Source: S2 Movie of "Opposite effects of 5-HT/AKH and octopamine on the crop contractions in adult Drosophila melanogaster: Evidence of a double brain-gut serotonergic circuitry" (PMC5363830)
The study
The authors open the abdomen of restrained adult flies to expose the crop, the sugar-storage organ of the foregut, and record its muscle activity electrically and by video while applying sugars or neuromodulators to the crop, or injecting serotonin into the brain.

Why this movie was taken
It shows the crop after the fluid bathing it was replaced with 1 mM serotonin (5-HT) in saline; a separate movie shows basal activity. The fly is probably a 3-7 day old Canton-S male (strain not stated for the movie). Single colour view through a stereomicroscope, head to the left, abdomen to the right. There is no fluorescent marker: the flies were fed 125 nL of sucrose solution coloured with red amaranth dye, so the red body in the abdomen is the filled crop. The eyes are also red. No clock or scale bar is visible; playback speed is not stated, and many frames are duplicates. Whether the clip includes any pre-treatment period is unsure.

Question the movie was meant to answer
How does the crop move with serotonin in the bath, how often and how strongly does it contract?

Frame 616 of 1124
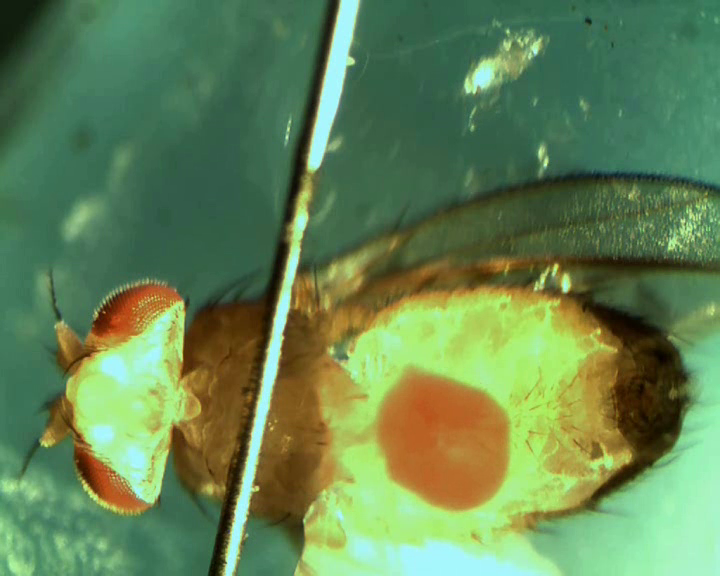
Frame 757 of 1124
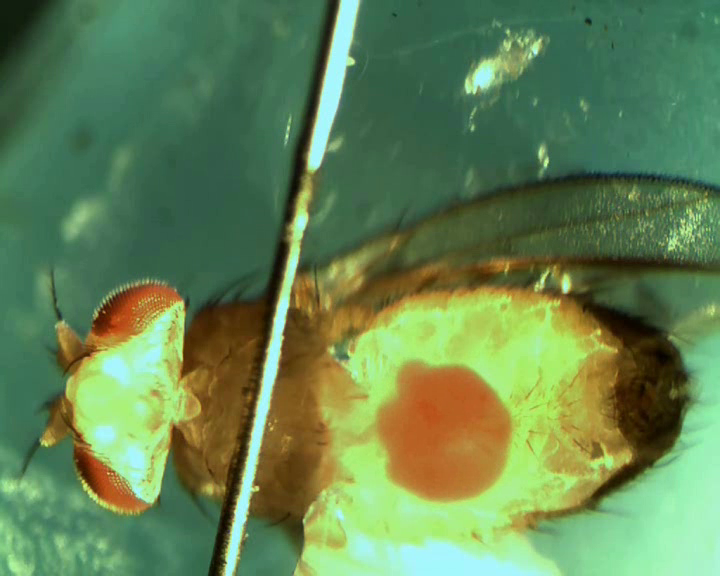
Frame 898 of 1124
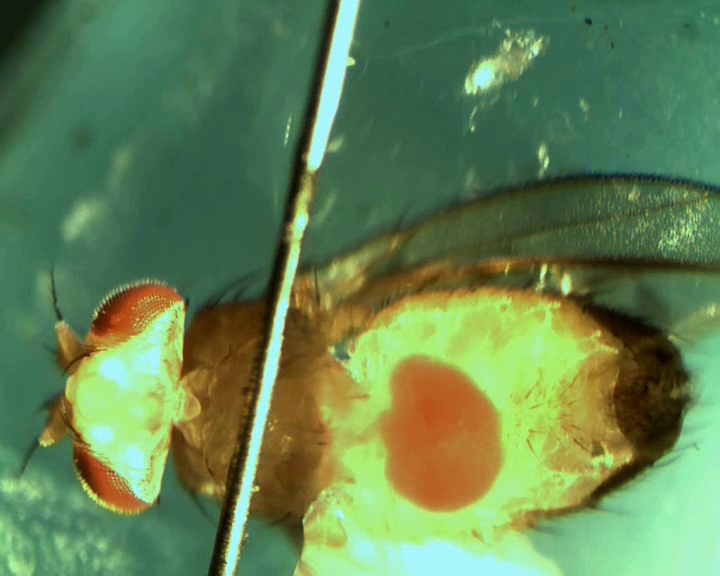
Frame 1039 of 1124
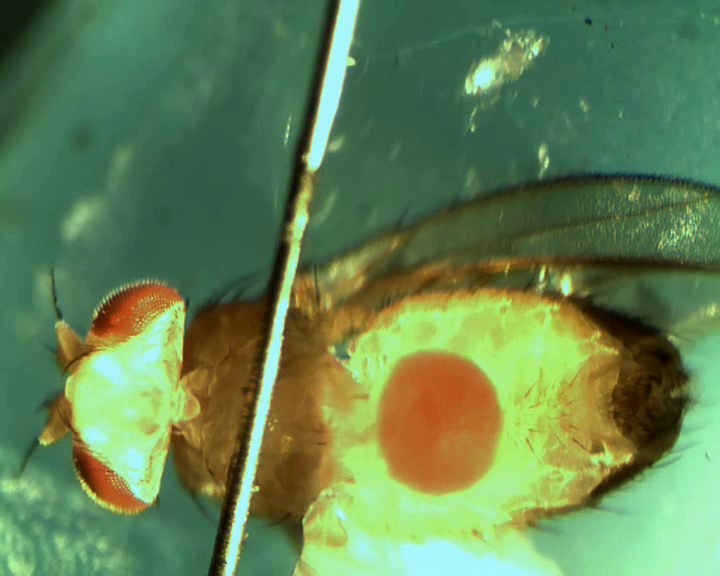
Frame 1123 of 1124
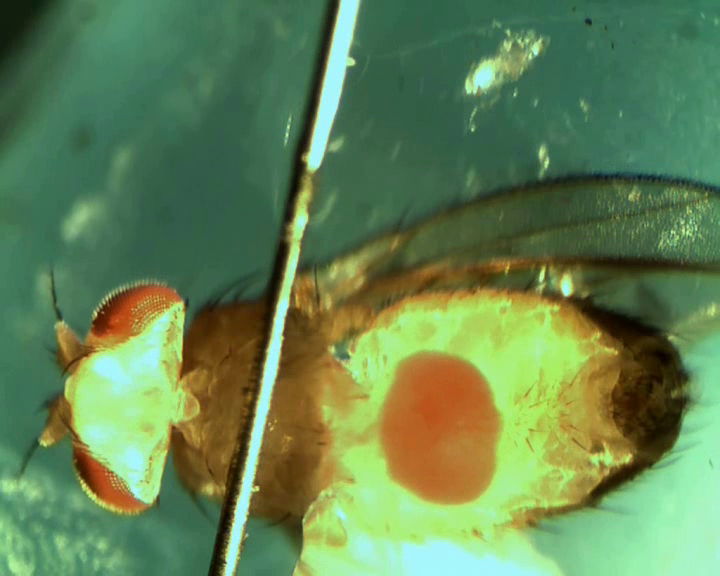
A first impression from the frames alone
Two crop rhythms may shift from about 2:1 to about 1:1. Seen, as counted in the notes: from 757 to 898 the wing-side front notches about twice for each slow shortening of the whole sac (about every 40 frames). From 898 to 1039 notches slow to roughly every 25-30 frames, close to the spacing of the waves travelling round the wall, and each clear wave ends in a notch. Notches stay at least as deep. Inference: the front region and the rest of the net may act as two oscillators that are at first loosely coupled and then locked, so slower notching could mean better coordination rather than a fading drug effect. Simple fatigue of a fast site is the rival reading.

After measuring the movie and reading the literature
Crop's two beats drift from 2:1 to 1:1
In one episode in one serotonin-bathed fly, a spot near the front of the crop beat twice for each squeeze of the rear wall, then slowed while the rear sped up until they beat one-for-one, but this one-for-one timing was not kept in a second serotonin clip of what looks like the same fly.

First, the limits. This is one transition in one fly. Whether one site drives the other cannot be tested on these files: that needs pacing or paired recordings. Phase locking in the 2:1 stretch was tested and not shown (p 0.14, 4 rear events), and the second serotonin clip does not keep 1:1 timing.

The fly crop is a sac wrapped in a net of muscle. After serotonin this crop shows a sharp notch in the wing-side front wall and an inward squeeze of the rear wall. I traced the outline and timed both. The first reader's count is right. From 757 to 898 there are 8 notches and 4 rear squeezes, mean intervals 19.1 and 38.7 frames, two notches in 3 of 3 full rear cycles. From 898 on there are 8 notches and 7 squeezes, both averaging 27.7 frames, one notch in 6 of 6 full cycles. Counts survive three segmentation thresholds. New images arrive every 4.5-4.9 frames throughout, so playback does not create the slowing, but times are good only to about five frames.

Two additions matter. Before 757 the notch already beats steadily, 17.0 +/- 1.4 frames, while the rear is irregular and unrelated in phase: the best evidence for two separable sites. And 1:1 is reached from both sides, since the rear speeds up from 39 to 28 frames. Mean notch depth goes from 8.4 to 11.7 px. Fatigue of the front site alone explains neither. Late, the notch follows the rear by 6-10 frames (p 0.024, uncorrected); using the wing-rear wall instead gives p 0.27.

S3 opens with what appears to be the same fly in serotonin. Its 7 rear events come with 7 shallow front dips by the radius measure used in S2, but distributed 1,2,2,0,1,1 per rear cycle, and only 2 clear notches by the indentation measure. So 1:1 coordination was temporary, or the front site was losing its own beat. Basal S1 has 2 to 4 front dips in about 1,120 frames depending on the measure, and ketanserin almost no wall motion. S4 was viewed, not measured.

The source paper's Fig 1C already says pumps P4 and P5 can be phase-locked or desynchronized; Figs 6 and 7 give rates. Blowfly work says P4 and P5 are not always equivalent, and oscillator locking is established for mammalian intestine. What is left is one measured episode of two sites within the P5 wall changing from unrelated to 2:1 to 1:1 counts. Temporary capture is the likeliest reading, about even odds; coupling itself is inferred.

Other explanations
1. The front site's own rhythm fades and it then contracts only when reached by the rear wave, with occasional failure. For: in S3 the indentation measure finds only 2 clear notches for 7 rear events. Against: notch depth in S2 does not fall, and fading alone does not explain the rear speeding up. About 0.25; overlaps with capture.
2. Two independent rates drift across 2:1 and 1:1. For: few cycles, p 0.14 early, p 0.27 with the wing-rear signal late, irregular 1,2,2,0,1,1 in S3. Against: 6 of 6 late cycles with lag 6-10 frames, p 0.024 uncorrected. About 0.2.
3. Playback, duplicate or segmentation artefact. Against: constant cadence, same events at three thresholds, notch visible by eye. About 0.03.
4. Passive bulging at constant volume. Against as a full account: the notch is a sharp local indentation that continues without rear squeezes at 560-757. About 0.02.

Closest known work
Nearest: PMC5363830 (opened), same preparation; reports phase-locked versus desynchronized activity of P4 and P5. Different: pump against lobe, no ratio or time course. PMC3841069 (opened), Phormia crop: P4 and P5 contractions not always equivalent and may be under different controls; no timing ratio. PMC7494877 (opened), mammalian small intestine as coupled oscillators with locking and frequency steps; different organ. PMC4740389 (listing only), intestinal oscillator model. Liscia 2012 and Stoffolano 2010 not read. Left as new: one episode, in one fly, of two sites within the P5 wall going from unrelated through 2:1 to 1:1 counts; not found in the papers searched.

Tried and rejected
First segmentation cut into the pale rear patch and was replaced. Dense tracking gave no output once and was rerun. Sac length was a good slow signal at 757-898 but missed later events. Wing-rear wall gave ratio 1.05 late with poor phase (p 0.27). A circulating wave: late lags rise from rear to wing side (0 to 12 frames), but constant-volume shape change and sparse images prevent a claim. Curvature map too noisy for counts. The S3 result depends on the measure: 7 front dips by radius, 2 notches by indentation.

